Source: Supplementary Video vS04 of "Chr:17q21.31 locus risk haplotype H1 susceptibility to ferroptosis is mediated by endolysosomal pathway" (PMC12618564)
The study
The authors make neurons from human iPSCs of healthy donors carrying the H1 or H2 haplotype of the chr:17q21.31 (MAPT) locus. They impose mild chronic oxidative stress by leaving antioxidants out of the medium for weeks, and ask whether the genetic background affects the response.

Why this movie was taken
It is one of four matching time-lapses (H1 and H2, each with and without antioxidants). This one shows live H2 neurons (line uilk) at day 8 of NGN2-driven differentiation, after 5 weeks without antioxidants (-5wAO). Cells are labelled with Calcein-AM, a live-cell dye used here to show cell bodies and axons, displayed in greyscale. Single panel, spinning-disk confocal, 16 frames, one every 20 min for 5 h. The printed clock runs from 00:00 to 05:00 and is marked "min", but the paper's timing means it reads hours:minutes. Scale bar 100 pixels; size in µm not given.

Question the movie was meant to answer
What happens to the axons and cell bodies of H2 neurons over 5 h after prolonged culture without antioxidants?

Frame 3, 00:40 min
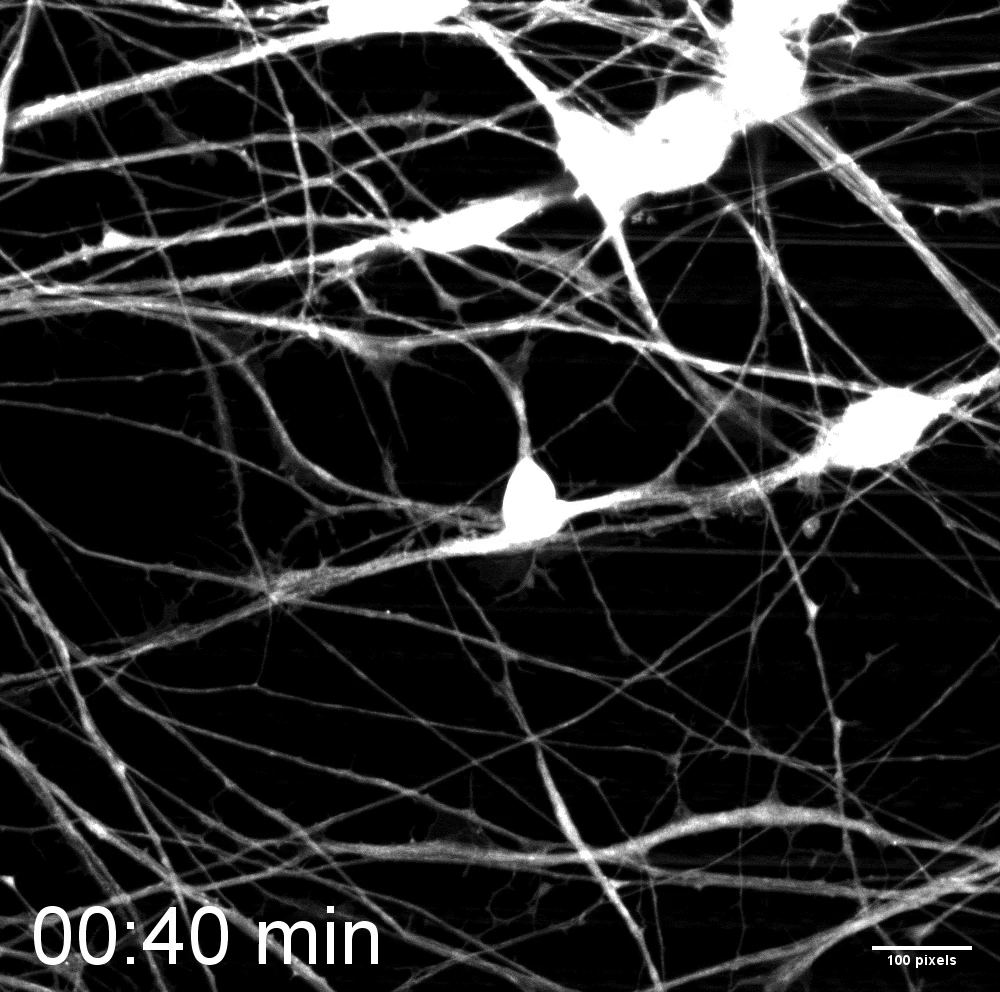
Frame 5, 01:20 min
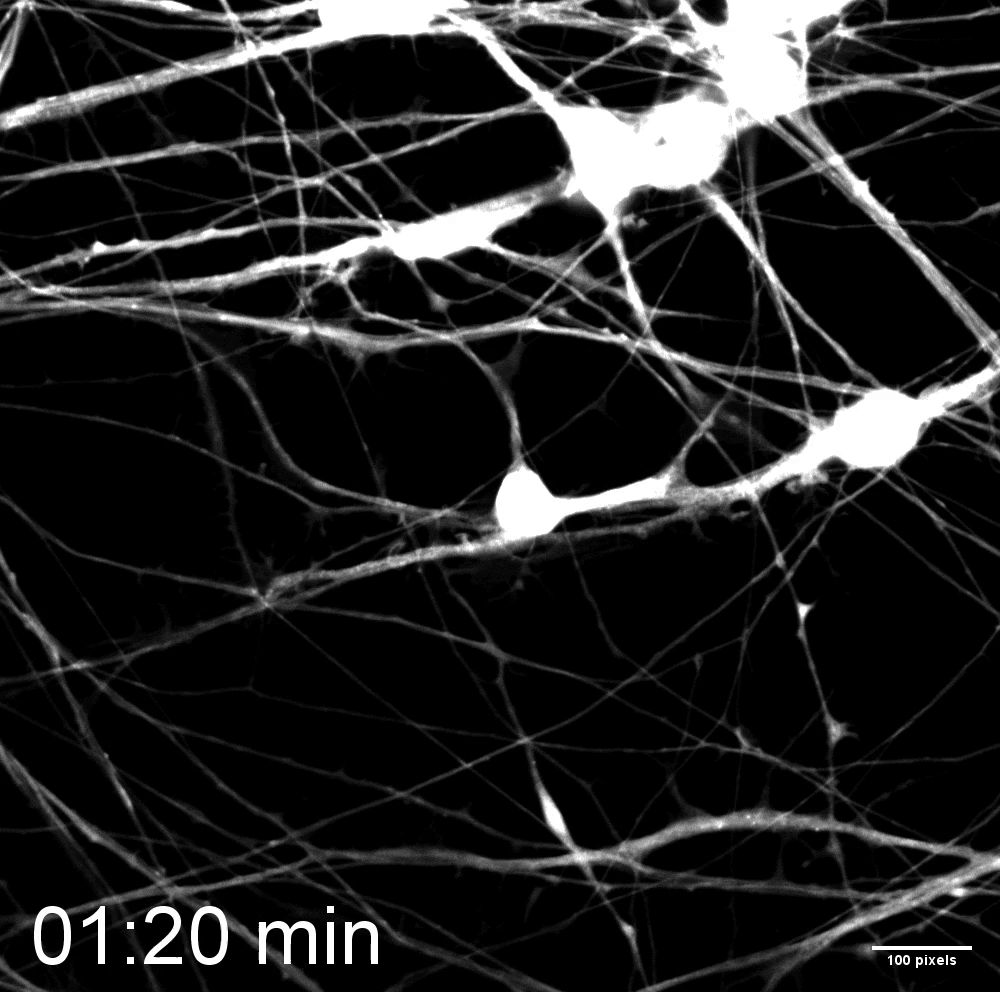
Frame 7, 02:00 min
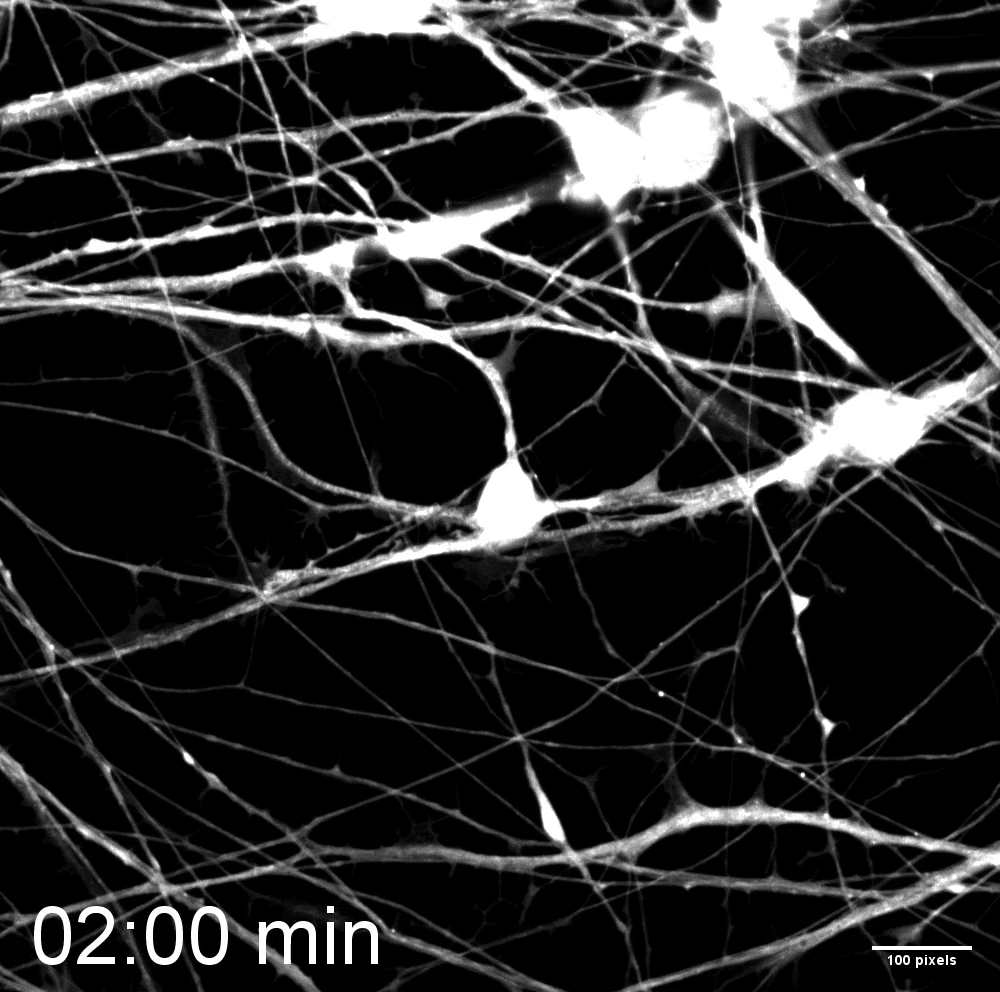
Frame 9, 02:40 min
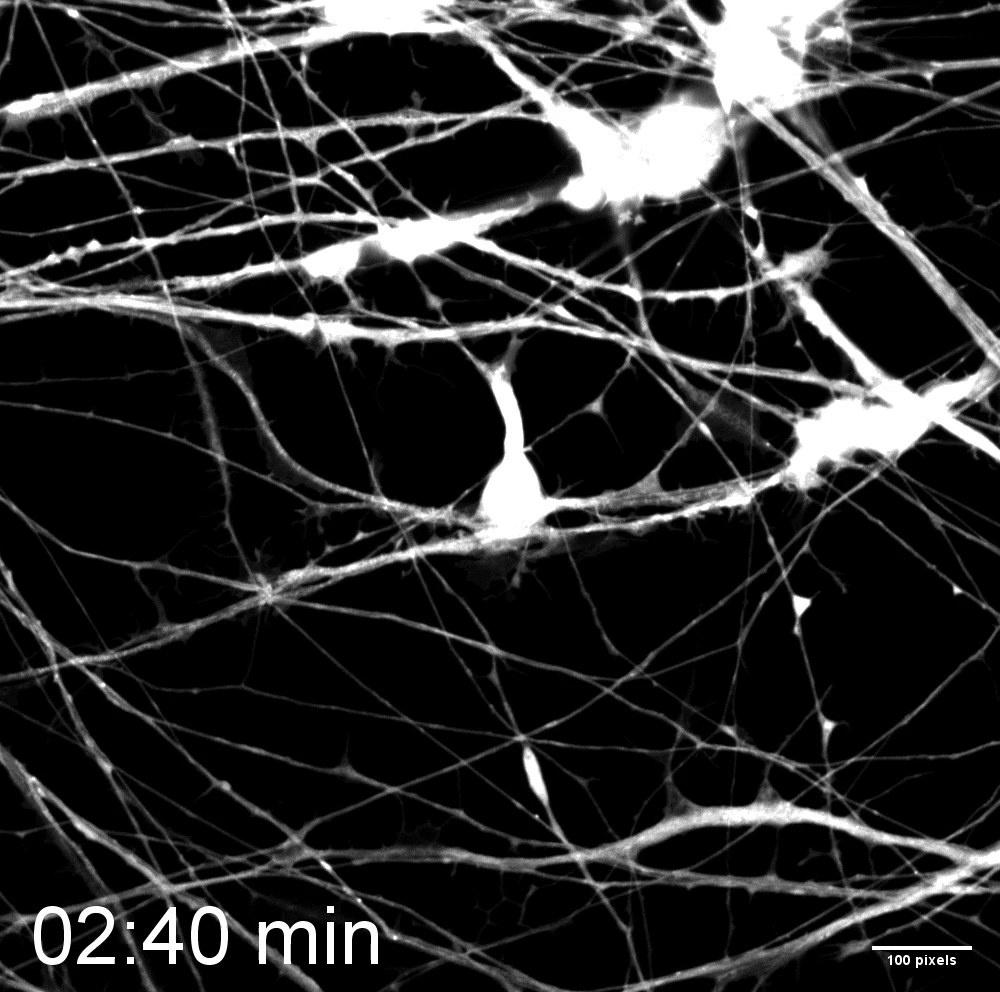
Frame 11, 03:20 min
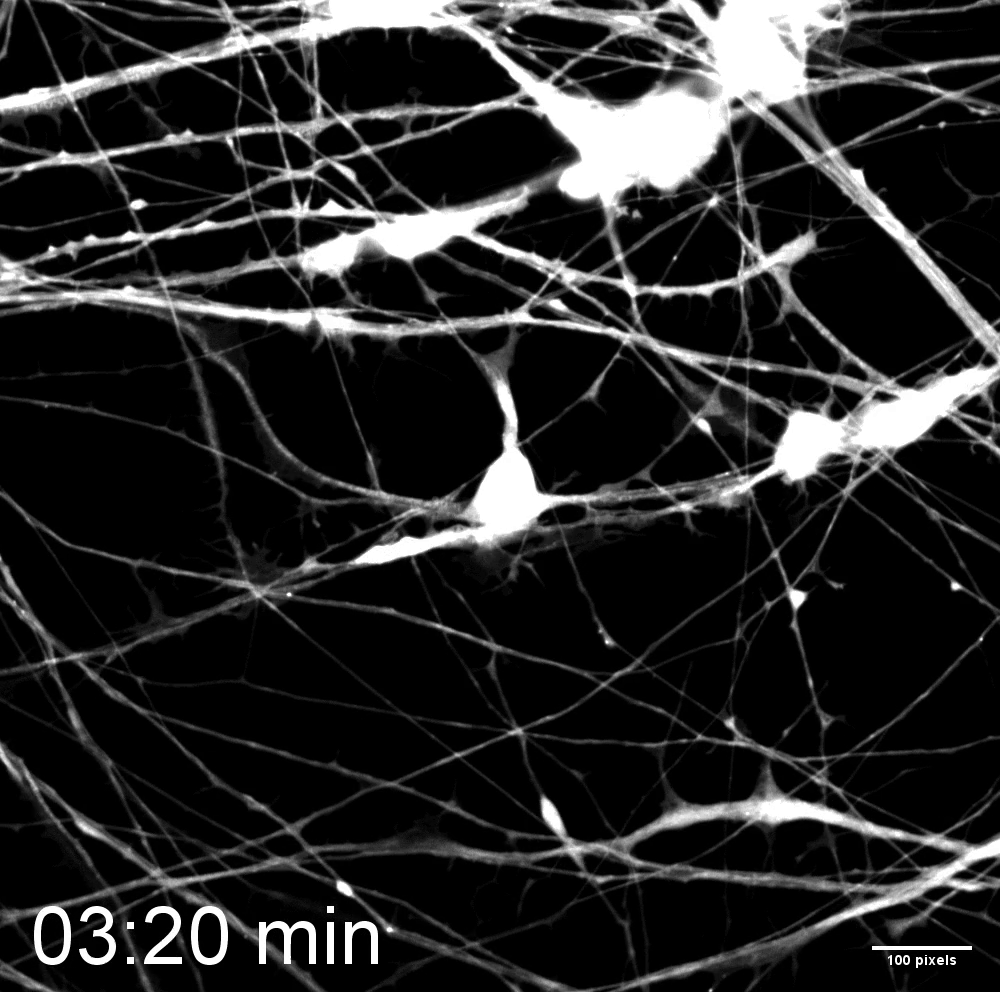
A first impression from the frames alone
A large bulge moves inward toward the soma and leaves a faint web behind. Seen: the process brightens at 01:40. At 02:00-02:20 it is wide at and beyond the bundle, with a narrower neck above the soma. By 02:40 the wide part fills only the stretch next to the soma, and by 03:00 it is shorter. A faint triangular web remains at the bundle. Established: described actin waves in rodent neurites generally run outward. Inference: inward movement of so much cytoplasm suggests retrograde bulk flow, contraction of a distal enlargement, or another slender cell moving along the process.

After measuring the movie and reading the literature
A neurite swelling travels inward to the soma
In one living human neuron, a large swelling in a slender process moved toward the cell body within about an hour, and one process in the antioxidant-fed control of the same line also emptied inward, so this is more likely ordinary young-neuron remodelling than damage, though its cause was not tested.

What is missing comes first: there is no nuclear dye, no cytoskeletal label, no unsaturated volume signal and only one frame per 20 minutes. The cause, and whether the contents enter the soma, are therefore untested.

What is seen is one event. The central neuron of this H2 culture has a process that runs up to an axon bundle and on to a branch beside another cell. It is thin for the first 80 minutes. At 01:40 and 02:00 it is wide far from the soma and thin near it; at 02:20 the wide part, up to 24 px across, spans most of the length down to the soma; at 02:40 only the stretch nearest the soma is wide. The rear edge advanced 69, 103 and 25 px per frame, and the centroid moved inward at both thresholds. A static bundle stayed equally bright over these frames. The display then dims, so the loss was re-read at matched brightness: about 60-65% of the peak volume proxy is gone by the end, and a bright segment remains near the soma.

The faint web was present from the start, so it was not left behind. Of the other two processes traced on this soma, the left one shrank inward but the right one first widened outward before collapsing. Inward movement is thus not a rule for this cell.

In the antioxidant-fed H2 control one process emptied toward its cell cluster between frames 9 and 14, though how it filled is not resolved. The one process traced in the antioxidant-fed H1 movie showed a stationary swelling, and the stressed H1 field has no comparable neuron. So inward emptying was found in 1 of 3 matched movies, and it can happen without antioxidant withdrawal.

The best explanation is reversible inflation of a neurite that empties toward the soma (about 55%). Soma area rises afterwards, but within its own variation. The main rival (28%) is a slender body moving along the tracks: elsewhere in this movie a bright spindle moves down a process and a streak continues beyond the next soma.

The authors mention 'transient swellings due to big cargo transport movements' here, and the passages read give no measurement; a column about 190 px long fits poorly with one cargo. The nearest paper opened, PMC4805541, describes outward waves that widen neurites. Microtubules flow inward in young neurites, and inward actin waves appear when ARP2/3 is blocked. What is left as new is the inward direction of so large a bulge, in one human neuron.

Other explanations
1. Slender body, other cell or its process sliding along the tracks, 28%. For: a bright spindle elsewhere in this movie moves down a process and in f9 a streak continues beyond the right-hand soma (to 387), 1 event; lumps appear on both sides of the central soma in f10-16; in f7 the bright column reaches up to the tail of the upper cell. Against: at most 24 px wide versus a 68 px soma, so a nucleus would have to be strongly elongated; no body seen leaving. No nuclear dye.
2. Inward actin or growth-cone-like wave, 10%. For: waves widen neurites; inward actin waves appear after local ARP2/3 block. Against: described waves run almost only outward, and the bulge has a smooth outline.
3. Single large cargo (the authors' phrase for such swellings), under 5%: a column ~190 px long fits poorly.
4. Focus shift or display scaling, under 3%: bundle stable over f6-9; gain only exaggerates f9-f10.
5. Stress-induced beading, under 3%: beads in H1 -5wAO are round, multiple and precede fragmentation; this process survives.
6. Filling from the soma outward: contradicted for the upward process (f6-7 wide distally, thin near the soma), though the right process did widen outward.

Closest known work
Nearest opened: PMC4805541 (passages): in rat/rodent-type primary hippocampal neurons actin waves transiently widen the neurite with more cytoplasmic volume, 2-3 um/min, nearly always outward. Same: transient volume increase moving along a neurite. Left as new: inward direction, a smooth bolus, in a human iPSC-derived neuron.
PMC13538037 (passages): cortical neurons cycle through retraction and growth; when ARP2/3 is blocked locally, actin waves run from growth cone to soma (14 of 25). Same direction in that condition; no bulk bolus in the passages read.
PMC9635824 (passages): microtubule array flows to the soma at 0.53 um/min; a possible motor, not a bulge.
PMC5741660 (passages): actin waves 2.2 um/min outward that pull the growth cone back.
PMC5532600 (passages): migrating neurons form a swelling in the proximal leading process that the nucleus enters; here the soma moves only ~20 px.
PMC7105375, PMC6131297: abstracts only; axon diameter under actomyosin control and fluctuating.
Bradke & Dotti 1997, cited in the above, not opened.

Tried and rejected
Soma area as test of uptake: came out undecided, change within baseline and saturated. Web left behind: rejected, present before. Focus/gain as whole explanation: rejected (control bundle), but gain did inflate the apparent loss. Stress requirement: not supported, 1 inward emptying with antioxidants. 'Processes take turns' as a rule: dropped; one cell, overlapping in time (right still wide in f6 when the upward one begins), and the right one widened outward. Repeat in H1 plusAO: not found in 1 traced process, although the same measure detects the moving spindle in the main movie. Micrometre speeds: depend on an assumed soma size. No report of an inward neurite bolus among the titles and abstracts returned.

